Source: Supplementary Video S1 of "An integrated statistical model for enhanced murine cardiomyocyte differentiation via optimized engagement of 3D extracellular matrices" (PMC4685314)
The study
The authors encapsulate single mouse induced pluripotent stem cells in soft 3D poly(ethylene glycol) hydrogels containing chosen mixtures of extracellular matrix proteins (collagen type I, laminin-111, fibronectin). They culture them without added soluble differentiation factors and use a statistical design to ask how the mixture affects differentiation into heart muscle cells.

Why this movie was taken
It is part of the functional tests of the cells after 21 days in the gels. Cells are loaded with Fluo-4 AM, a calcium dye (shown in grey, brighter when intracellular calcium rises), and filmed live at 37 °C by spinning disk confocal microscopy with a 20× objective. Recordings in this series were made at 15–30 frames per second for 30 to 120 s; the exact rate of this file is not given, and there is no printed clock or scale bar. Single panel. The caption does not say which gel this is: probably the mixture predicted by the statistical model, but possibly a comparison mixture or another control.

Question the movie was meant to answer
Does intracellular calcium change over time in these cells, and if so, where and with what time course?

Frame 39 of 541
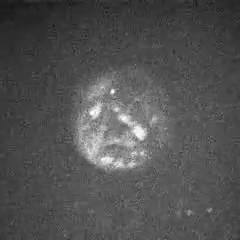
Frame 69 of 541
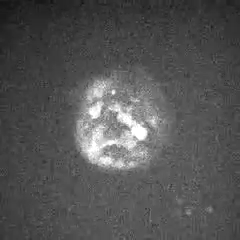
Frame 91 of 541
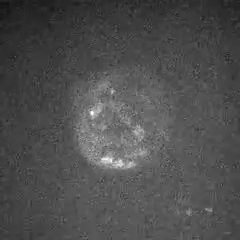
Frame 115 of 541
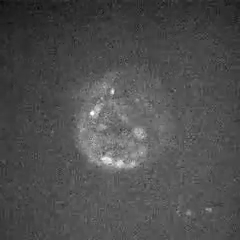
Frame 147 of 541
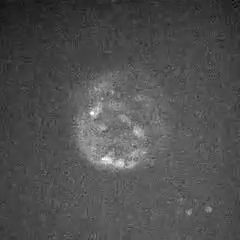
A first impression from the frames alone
The independent spot looks locked 2:1 to the network at first, then loses the lock as it slows. The summary says the spot has no fixed relation to the beat, but the noted onsets suggest two regimes. Onsets near frames 36, 63, 98 and 131 fall within about 4 frames of network rises near 35, 67, 100 and 133. One extra event lies in each gap (about 46, 79, 115 and 150), so there are two per beat. From about 165 the pattern breaks: the next onset comes about 14 frames after the sixth firing, then about 4-6 and 3 frames after the next two, with some beats missed later. The spot gives nine events by about 165 and nine in the remaining 375 frames, while the network keeps its pace. Coupled-oscillator theory allows frequency locking and its loss. That a weakly coupled cell lost entrainment, through failing coupling, light stress, dye buffering or store depletion, is inference. The relation was found after looking, and two similar rhythms can align by chance over a few beats.

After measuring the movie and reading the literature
Slowing independent cell; early beat-matching fits chance
In one small colony of stem-cell-derived tissue, one tiny spot flashed with calcium 18 times on its own schedule and became slower and more irregular while the network around it kept beating; its early "two flashes per beat" match is no better than a free rhythm of the same speed would give.

The tests that would prove coupling or its loss (gap-junction block, light doses, ablation, more colonies, uncompressed files) cannot be run here. Those that could be run do not support a two-to-one lock.

The spot itself is real. In one colony, one spot fires 18 times against 17 network beats. Its position is fixed, the background flat and no frame duplicated, and it is bright between beats in raw frames. A search of all active pixels finds no second point so independent of this network. All 18 events clip, so equal height is only approximate.

Its rate falls. Nine events come before frame 165 and nine after; mean interval goes from 17.0 to 38.2 frames. Allowing for choice of split, p is 0.007, but the simple count gives 0.066, and neither half shows a trend. This is best called a change to slower, irregular firing.

The lock is not established. Four of eight early onsets fall within about 4 frames of a beat, but three of those four come first, so those beats did not trigger them. From 63 to 151 the six events keep their own 17.45-frame clock better than exact half-beats. Same-rate surrogates match the alignment in 13-30% of cases, and nine ways of defining onset give p of 0.11-0.22. Evidence the other way: letting the rate vary gives 0.04-0.05, and one of four surrogates for the six-event window gives 0.017. Eight events cannot exclude locking with about two frames of jitter. The network is also irregular, at 37, 32, 38 and 36 frames, where the lock supposedly fails.

S2 contains one separate rhythmic element, with 43 then 30 events. It aligns with its network beyond circular shifts, mostly at 280-365, but weaker after correction and confounded by contraction and a neighbour. S3 contains one off-beat element with a single slow rise, no rhythm. The two-to-one pattern repeats in 0 of 2.

The paper plots one trace per gel and reports Cx43 staining; its Supplementary Fig. S4 could not be read. The nearest paper opened, PMC4710702, already describes regional asynchrony in human iPS clusters. What remains new is small: one element in one mouse colony changing rate within a recording. Cell identity, coupling and cause are untested.

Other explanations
1. Loose 2:1 locking (about 2 frames jitter), then loss: about 12%. For: R2 0.76 is typical of such a model (0.59-0.92); free-rate p 0.04-0.05; the break coincides with a long network interval. Against: drift, 3 of 4 matched onsets before the beat, uneven first pair, same-rate p 0.11-0.30.
2. Weak coupling with phase slips through the record: about 15%. For: last 5 onsets at beat phase 0.63-0.84 (R1 0.90, p=0.012); S2's element aligns beyond 507 circular shifts (R1 0.295, none as high; 0.203, p=0.006 after regression). Against: windows picked after looking; all 9 late events p=0.40; S2 alignment in the 280-365 window falls from 0.89 to 0.66 after correction, vertical movement there follows the network at r=0.83, and a network cell lies in the box.
3. Movement or focus: under 5%. Against: fixed centroid, events in diastole. Depth cannot be measured in a single plane.
4. Compression or light leaking from the network: under 3% for the events; it may shift onsets by 1-2 frames, especially near frame 15. Against: raw frames 50, 66 and 186 show the spot bright between beats.

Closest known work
Nearest: PMC4710702 (opened; passages): maps regional Ca2+ spike synchrony within human iPS cardiomyocyte clusters and its decline over weeks. Same: parts of a cluster firing out of step. Differs: human plated clusters, change over weeks; no single element's phase or within-recording slowing in the passages read. Left as new: only a description of one element, in one mouse iPS colony in a gel, changing rate over one recording.
PMC5797104 (opened; passages): theory of a mechanically paced cardiomyocyte with free, entrained and intermittent phase-slip regimes. Differs: external probe.
PMC8178324 (opened; passages): clusters synchronise to the longer interval. Differs: whole clusters, full synchrony.
PMC3883750 (opened; passages): spontaneous Fluo-4 transients in mouse ES-derived cardiomyocytes with InsP3-dependent rate. Differs: no network phase.
PMC9010850: listed, not opened.

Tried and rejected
Spot movement, duplicate frames, leakage, choice of onset threshold and background (nine variants). Other S1 points: (97,95) and (102,99) change sparsely off the beat, (137,100) follows the network, lower-right dots show no clear events. Late S1 lock: 5 of 9 events cluster, all 9 do not. S2 element near (185,31): alignment weakens after regression. S2 point (115,214), flagged by the search, is mostly slow drift with beat-locked ripple (R1 0.65, above all circular shifts), not independent. S3 point (94,147): one slow rise; its detected small peaks show no relation to beats (p=0.27). A check failed on a syntax error.

